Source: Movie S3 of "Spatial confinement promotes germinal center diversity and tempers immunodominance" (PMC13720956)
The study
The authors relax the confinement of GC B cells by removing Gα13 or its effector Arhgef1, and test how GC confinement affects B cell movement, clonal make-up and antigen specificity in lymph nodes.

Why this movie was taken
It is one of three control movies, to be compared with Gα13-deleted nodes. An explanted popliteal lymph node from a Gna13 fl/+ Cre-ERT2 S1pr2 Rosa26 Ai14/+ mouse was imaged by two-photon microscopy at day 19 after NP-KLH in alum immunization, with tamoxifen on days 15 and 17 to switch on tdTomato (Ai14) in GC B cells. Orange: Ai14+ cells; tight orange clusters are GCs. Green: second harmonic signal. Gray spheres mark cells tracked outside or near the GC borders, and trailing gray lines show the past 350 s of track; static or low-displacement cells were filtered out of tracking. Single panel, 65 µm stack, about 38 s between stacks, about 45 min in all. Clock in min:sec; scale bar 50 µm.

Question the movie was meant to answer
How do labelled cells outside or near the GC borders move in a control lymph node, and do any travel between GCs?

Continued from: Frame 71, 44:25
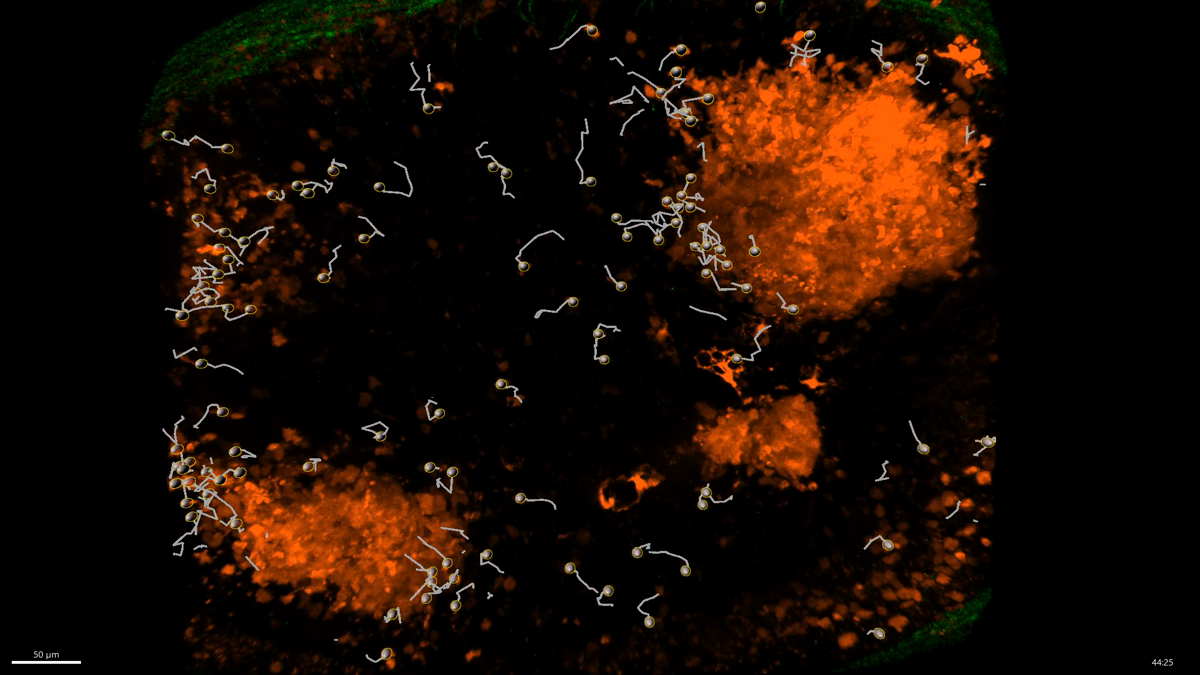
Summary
GC B cells are held in dense clusters; in other work, Gα13 signalling through Arhgef1 inhibits migration and confines them (PMC11362015). In this control node, three tdTomato-labelled GCs stay discrete for about 45 minutes, while scattered labelled cells crawl through the follicle and along GC borders. From 4:26 to 14:36, most outside cells move along kinked, differently directed paths, a few step about 25-35 µm off the GC rims, and one curls in to touch the smaller GC. From 19:40 to 31:05, cells slide along borders, reverse headings and appear to slip inward as well as outward; a gap cell reaches the smaller GC's border at 25:23, and near 30 minutes a labelled cell pulls out of that border. At 36:48, two cells cross much of the narrow gap in opposite directions; by 42:31 one has turned back toward the smaller GC, and at 44:25 it is stalled beside a branched body. The smaller GC shrinks in projection throughout, probably mostly from drift in depth.

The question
Labelled cells outside or near the GCs move actively but locally, with frequent turns and some runs of 40-60 µm. They follow borders, make modest excursions and sometimes reach a GC. I saw no cell leave one GC and enter another. The movie answers the movement part clearly (9:31, 25:23, 44:25). It answers the travel part only partly: cells touch the smaller GC at 14:36 and 25:23 and others come close at 36:48 and 44:25, but none was seen leaving a different GC first, tracks end, overlap in depth obscures entry, and slow or rare trips could be missed. In a Gα13-deleted node from the same study (Movie S4), tracks scored as GC-to-GC travel are highlighted; none are highlighted here. Whether Gα13 limits such travel needs counts across both groups.

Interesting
1. The smaller GC narrows from about 150 to 90 µm and steadily loses just over half its projected area, mainly on its side toward the third GC. Cells could be dispersing, but the third GC also loses about a fifth, the larger GC grows, capsule signal fades and a loose labelled group emerges at the opposite tissue edge, favouring drift (fairly confident). Drift-corrected volumes with cell counts would decide.

2. The stationary branched body in the gap has round voids from the start, another body beside the smaller GC encloses a void about 25 µm wide, and a star-shaped one brightens late where a runner's track ended. They may be tingible body macrophages carrying tdTomato from engulfed GC B cells (moderate confidence; cell type unproven); in other work these macrophages do not migrate but catch dead-cell fragments with their processes (PMC7614509). A macrophage reporter, MerTK or CD68 staining, and a death marker would test this.

3. Tracked cells crowd the larger GC's follicle-facing rim throughout, beside a dimmer sector. This could be an exit niche for memory precursors, or follicular helper T cells (low confidence, since tracking selection could create it). FDC labelling, CCR6 and CD4 staining, and unbiased tracking around the whole border would help.

